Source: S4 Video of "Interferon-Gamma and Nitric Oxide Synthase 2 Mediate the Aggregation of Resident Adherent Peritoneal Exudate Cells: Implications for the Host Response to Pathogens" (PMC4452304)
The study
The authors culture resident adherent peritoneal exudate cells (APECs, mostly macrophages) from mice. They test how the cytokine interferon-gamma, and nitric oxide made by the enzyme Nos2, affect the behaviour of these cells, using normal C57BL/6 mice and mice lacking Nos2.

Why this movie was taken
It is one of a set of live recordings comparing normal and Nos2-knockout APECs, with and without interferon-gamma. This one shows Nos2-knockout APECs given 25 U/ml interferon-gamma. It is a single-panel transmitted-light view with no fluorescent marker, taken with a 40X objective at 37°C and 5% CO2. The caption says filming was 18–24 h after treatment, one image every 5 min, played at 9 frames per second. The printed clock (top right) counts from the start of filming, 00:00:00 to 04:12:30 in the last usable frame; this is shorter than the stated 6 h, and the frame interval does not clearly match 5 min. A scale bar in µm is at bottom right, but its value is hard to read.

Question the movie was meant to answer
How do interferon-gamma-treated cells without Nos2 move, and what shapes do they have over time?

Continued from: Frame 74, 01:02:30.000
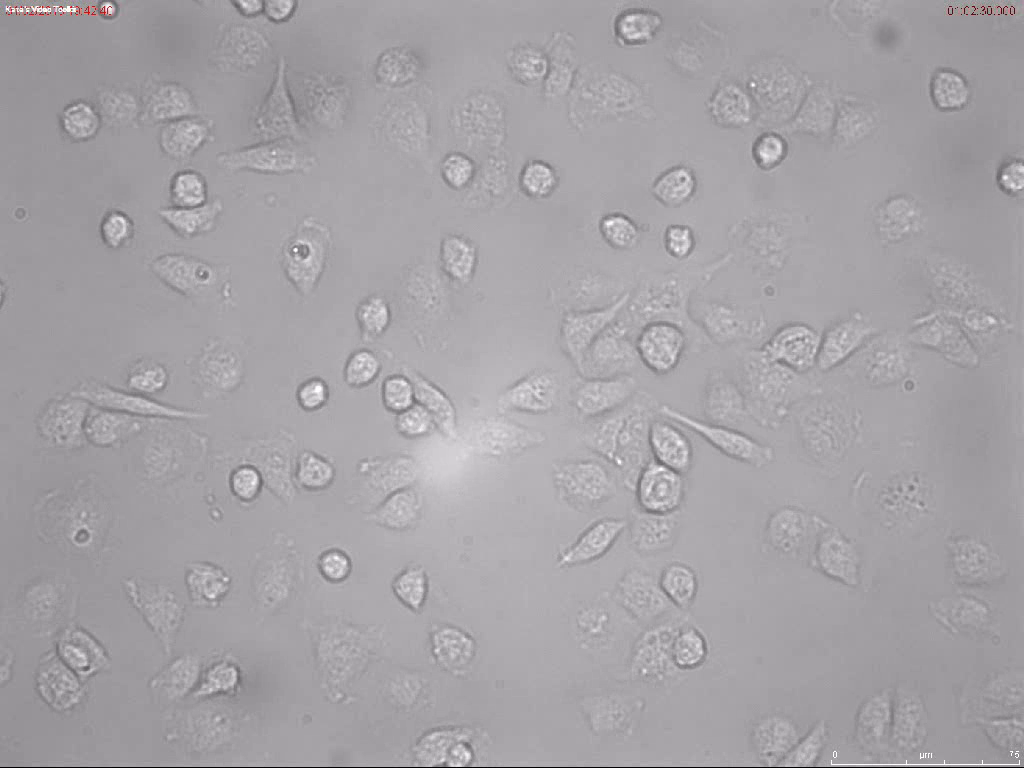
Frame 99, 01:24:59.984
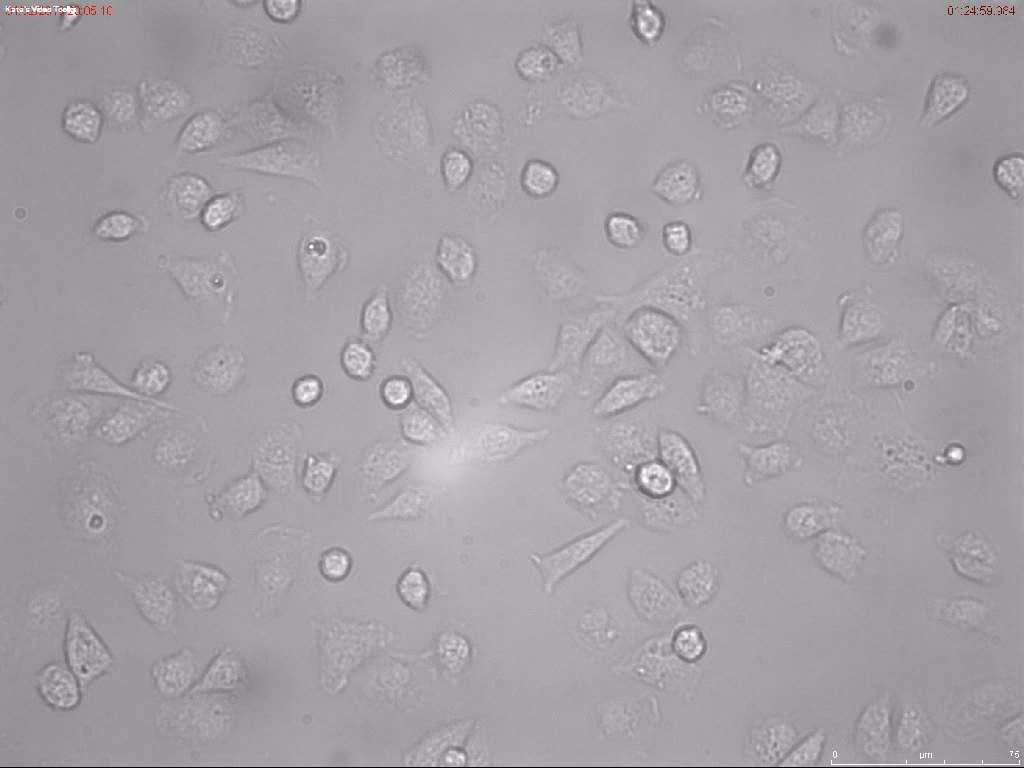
The longest-lived polarity axes in these macrophages are now breaking down or being reorganized, so persistence lasts tens of minutes rather than becoming fixed. The right-hand spindle keeps its slender tail for just over ten minutes, then pulls it into the body within roughly five, leaving an angular cell almost in place. Such abrupt recoil fits adhesion release under myosin tension, though neither is seen directly. The upper-left fan loses its anchored tail more gradually and flattens without having migrated far.

The left-hand spindle instead broadens at one end as its opposite tail shortens, a modest front-rear shift. Below the central cluster, a short spindle lengthens from a nearly fixed tip and forks at its other end, suggesting protrusion outpaces rear release.

The cell with the ring-shaped inclusion becomes small and refractile, probably losing adhesion; division or death cannot be judged. A small, bright cell enters from the right edge at about 01:07, squeezes past two macrophages and covers roughly 75 µm in ten minutes, changing shape as it goes. It then slows beside the granule-rich, vacuolated macrophage. Its speed and deformation suggest an actively crawling small leukocyte, though no marker identifies it; uptake is not shown.

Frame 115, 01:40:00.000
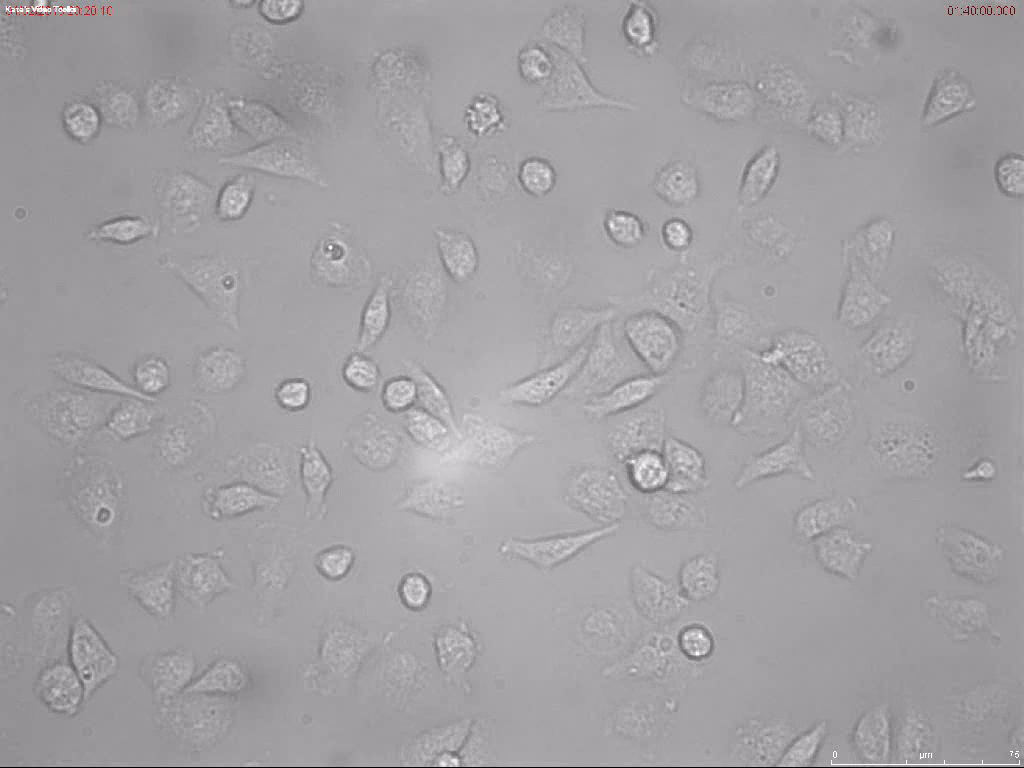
These macrophages are resolving competing protrusions into single axes. Below the central cluster, the forked spindle first stretches both arms, then withdraws one within about ten minutes and becomes a smooth, two-ended cell around a nearly fixed opposite tip. One front probably outcompetes the other as actin assembly and adhesion concentrate there. The central-cluster spindle elongates sharply along its neighbour in the last few minutes. The round cell left of it turns lemon-shaped, then rounds up again, so not every axis is stabilized.

Near the top, a flat granular cell contracts into a compact body covered in rounded lobes, which persist for at least seven minutes. This resembles blebbing, driven by cortical contraction in other cells; apoptosis is possible but unproven.

The small body beside the vacuolated macrophage elongates, rounds, then moves away with a pointed tail. It is probably a small motile leukocyte rather than debris, and it was not engulfed.

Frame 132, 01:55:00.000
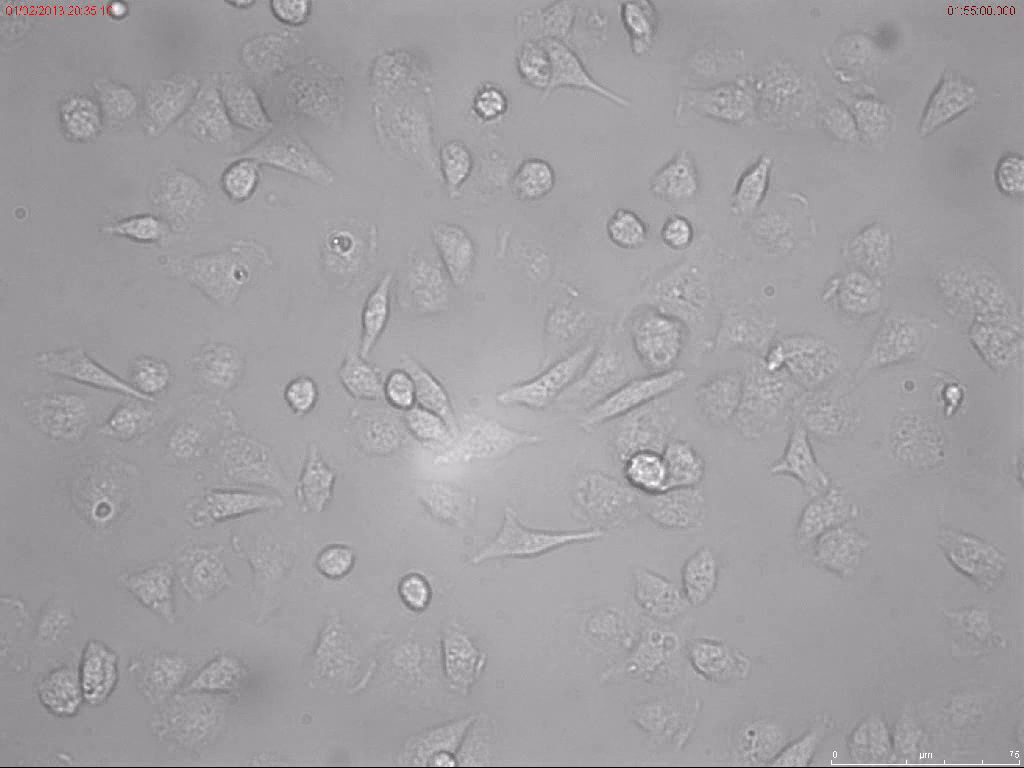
Long-lived roundness in these macrophages can end abruptly. A round cell beneath a spindle left of centre stays round for about five minutes, then within the next five flattens, turns angular and reaches that spindle's tail, keeping that form. Another in the lower right spreads into a flat, granular body over the same period. New actin protrusion and adhesion probably drive both; the opposite change occurs in an upper-left tapered cell, which rounds up within minutes.

Single axes are also provisional: the spindle below the central cluster grows a second arm again, while its leading end advances and its formerly fixed tip now withdraws modestly. Several flat cells carry curled edges, probably ruffles. The central-cluster spindle lengthens along its neighbour.

The lobed cell near the top becomes more compact and its rim much smoother, so its blebbing has subsided, but it keeps a bright, uneven interior and does not re-spread; its fate is unclear. The small, probable leukocyte jumps several diameters within minutes, whereas the macrophages mostly remodel near their places.

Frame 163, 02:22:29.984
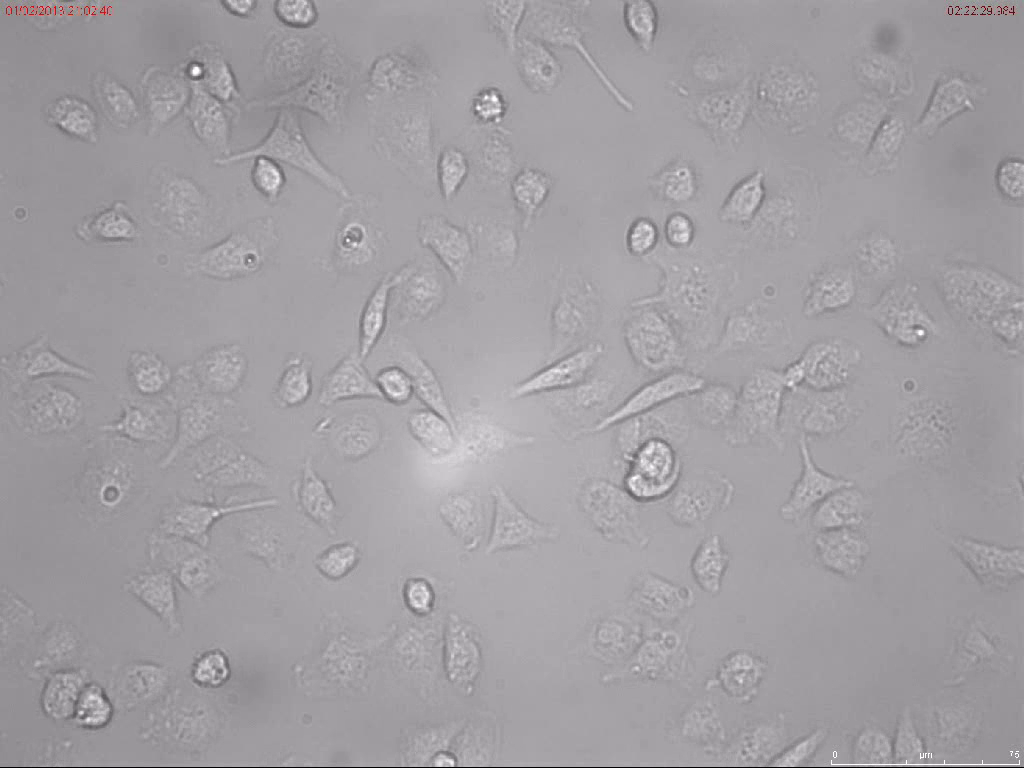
A macrophage beside the central spindles appears to be enwrapping a neighbour. The bright, round cell and its flatter partner start side by side; from about 02:07 the partner bends around it, and within fifteen minutes forms a pale crescent beneath it inside one compact outline. This suggests engulfment, probably an actin-rich phagocytic cup closing around a dying or weakly attached cell. One cell sliding over the other is possible, and complete internalization is not shown.

Elsewhere, retraction is often rapid: the two-ended cell below the central cluster pulls in its long arm within about five minutes and becomes a triangle, almost in place. The far-left spindle draws its tail off the round cell it had touched as its body shifts away, a modest crawl. By contrast, a tail near the top stretches thin with its tip nearly fixed, suggesting slow rear release.

The compact cell near the top regains a bumpy rim. A second cell, at the lower left, rounds up at about 02:17 into a similarly bright, knobbly body, so such contraction is not confined to one cell; death is possible in both but not shown. The probable leukocyte seems to end against a macrophage near the right edge; contact or uptake cannot be distinguished. Another small, bright body enters near the top at about 02:10 and settles among macrophages there.

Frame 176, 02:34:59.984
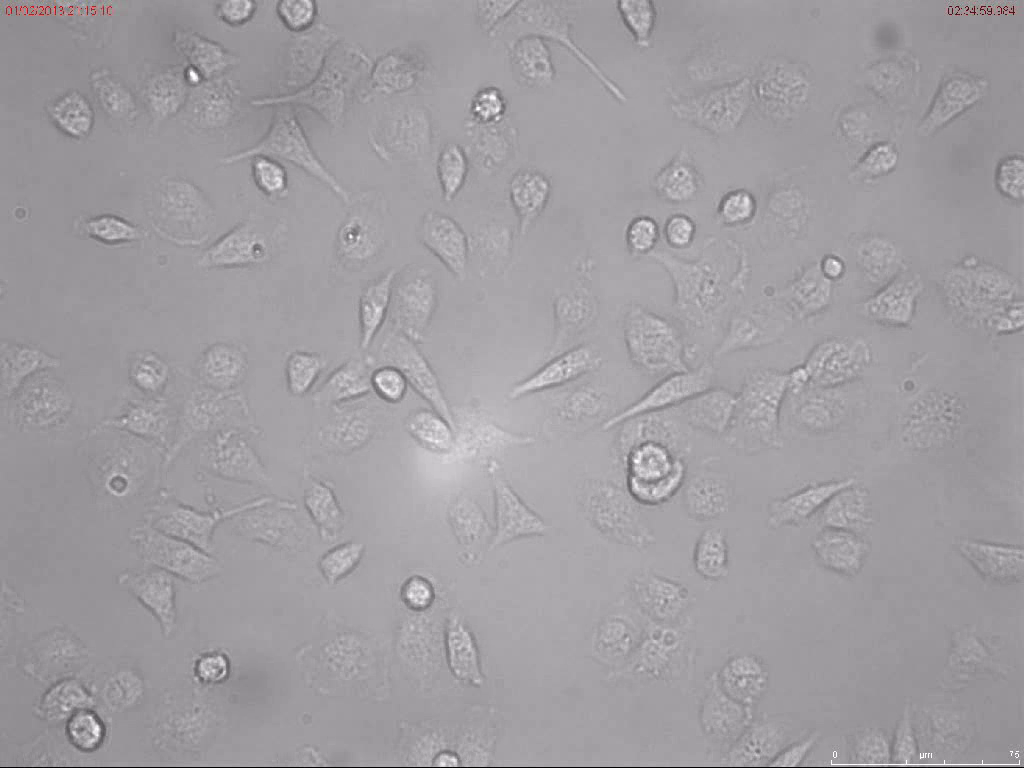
The small probable leukocyte leaves the macrophage it had reached, so that meeting was contact rather than completed uptake. It elongates against the macrophage's tapered end for about five minutes, crosses within roughly two and a half minutes to the neighbouring macrophage, then rounds up at that cell's edge. Such squeezing and rapid transfer suggest active, weakly adherent motility, whereas both macrophages mainly reshape in place.

The suspected engulfment has not visibly progressed: the bright round cell still sits above its pale crescent-shaped partner, with a sharp boundary between them. A stalled phagocytic cup is possible, but so is persistent wrapping or overlap without uptake.

Macrophage polarity still collapses abruptly. A spindle near the paired round cells keeps its pointed end for about ten minutes, then becomes round and refractile within the last two and a half. Farther down, a three-pointed cell withdraws its long arm and resolves into a spindle. Adhesion release under myosin tension probably contributes to both. The lobed cell remains lobed, favouring sustained cortical disturbance over a brief episode.

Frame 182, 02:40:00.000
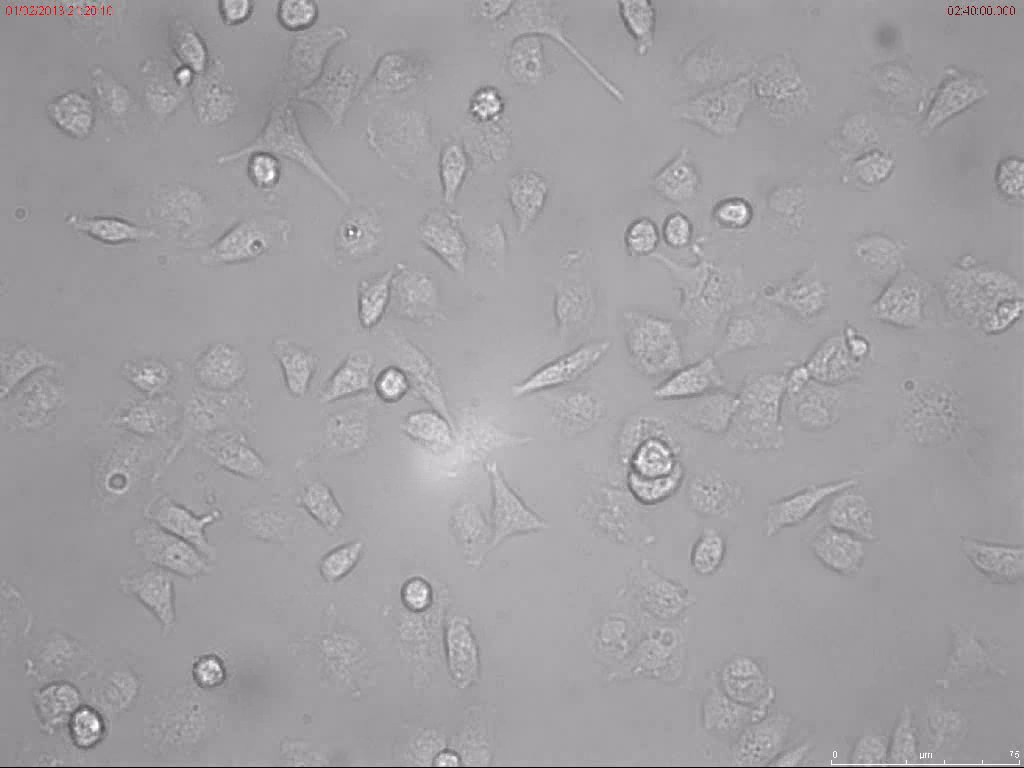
Several of these macrophages are releasing long processes almost at once, each keeping its cell body nearly in place. The spindle above the round pair keeps its long tail at first, loses it within two and a half minutes, then broadens into a wedge. In the next two and a half minutes, a lower-left cell pulls its long arm back to a short stub, and an upper-left cell withdraws its tail, while the branched cell just below it keeps its arms. Adhesion release under myosin tension probably explains these recoils, decided cell by cell.

The suspected engulfment now looks less likely: the crescent-shaped partner has thickened, and the round cell sits higher above it across a clear boundary. Overlap or transient wrapping fits better than a closing phagocytic cup.

The probable small leukocyte first elongates, then appears to reach another macrophage several diameters away, a move consistent with fast, weakly adherent crawling. The lobed cell remains lobed.

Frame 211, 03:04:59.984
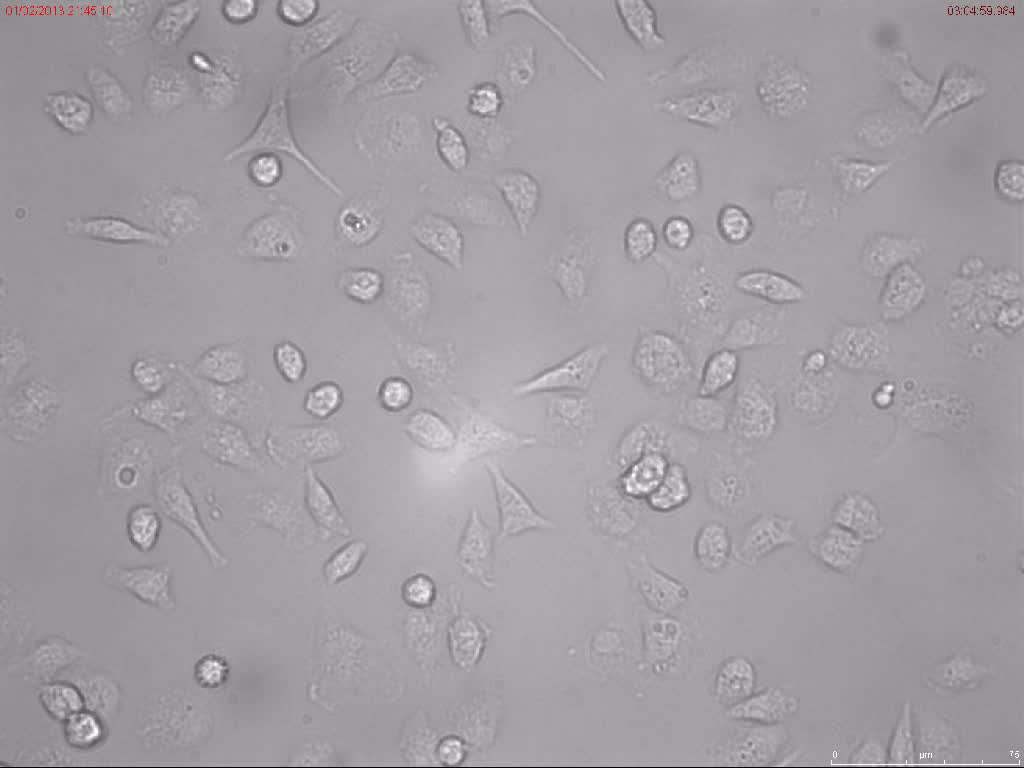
Many of these macrophages are giving up elongated shapes and drawing into compact bodies, with rapid recoil at the ends. The spindle to the right of the central one keeps its long point for over ten minutes, then shortens within about five to a rounded, refractile body. Left of centre, two tapered cells become ovals late in the interval. Adhesion release under myosin tension probably drives these changes, with no Nos2 required. Polarity persists elsewhere: the central spindle fans out at one end from a nearly fixed tip, a triangular cell resolves into a smooth spindle, and the lower-left neighbour of a rounding cell grows a long tail.

The suspected engulfment is now poorly supported: the paired cells lie side by side, separately outlined, so the crescent was probably overlap or transient wrapping.

The probable leukocyte crosses several diameters within minutes, lingers about ten, then doubles back and ends as a two-lobed body beside a flattened macrophage. Division cannot be judged.

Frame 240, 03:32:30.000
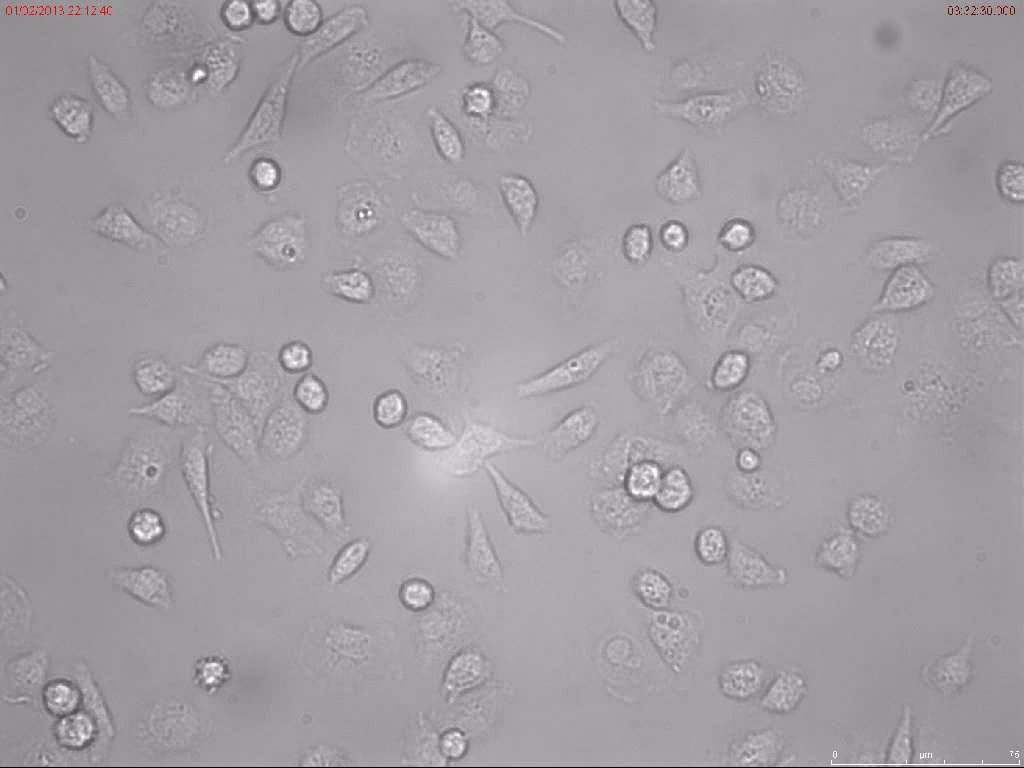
These macrophages again resolve branched or broad shapes into single axes, by losing arms or narrowing. The branched cell in the upper left keeps three arms for about five minutes, drops one within the next five, and becomes a spindle with its remaining ends nearly in place. The central fan narrows into a two-ended spindle, and a faint spread cell just below draws into a tapered oval within the last five minutes. Local actin assembly and myosin contraction probably compete here, selecting one axis.

Other cells reverse this: a tapered cell left of centre loses its point amid brief, curled edges and becomes compact, while the spindle below the small round trio shortens to an oval. Two compact cells left of centre come into contact by a small shift and elongation of one.

The probable leukocyte's two lobes resolve into one body with no second cell evident, arguing against division; it crosses several diameters within five minutes, passes across one macrophage and emerges at its far side by about 03:30. The compact, lobed cell gains company: a macrophage shifts down until it touches it by about 03:25, with a flat one already beneath. This could be the first contact in clearing a dying cell, but chance crowding is possible and no uptake is seen.

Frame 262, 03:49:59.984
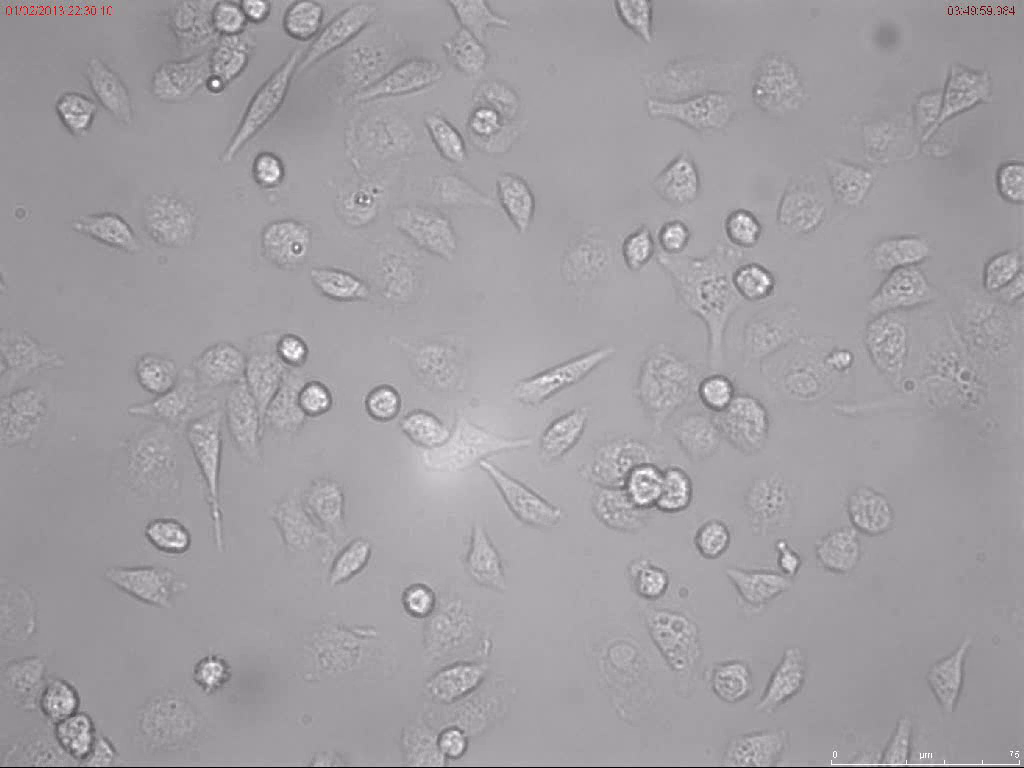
Tail formation and tail loss are again proceeding side by side in these macrophages. Right of centre, a flat, vacuole-rich macrophage spreads at its upper end and, from about 03:42, narrows below into a long tail reaching toward a round cell, a funnel shape built in roughly seven minutes. That round cell had been oval and tilted, rounding within the first five minutes with a small shift. Near the top, another macrophage keeps its long tail for at least five minutes, then withdraws it by about 03:45. Myosin contraction and local adhesion turnover probably contribute to both changes. In the lower right, one of two adjacent compact cells lengthens into a spindle. The central spindles barely change.

The partner of the bright round cell briefly curves around it again, then relaxes with the boundary intact, supporting transient wrapping rather than uptake.

The probable leukocyte elongates, covers several diameters by about 03:42, then slows beside a macrophage and extends a knobbed process. Its speed still contrasts with macrophages that mostly reshape in place.

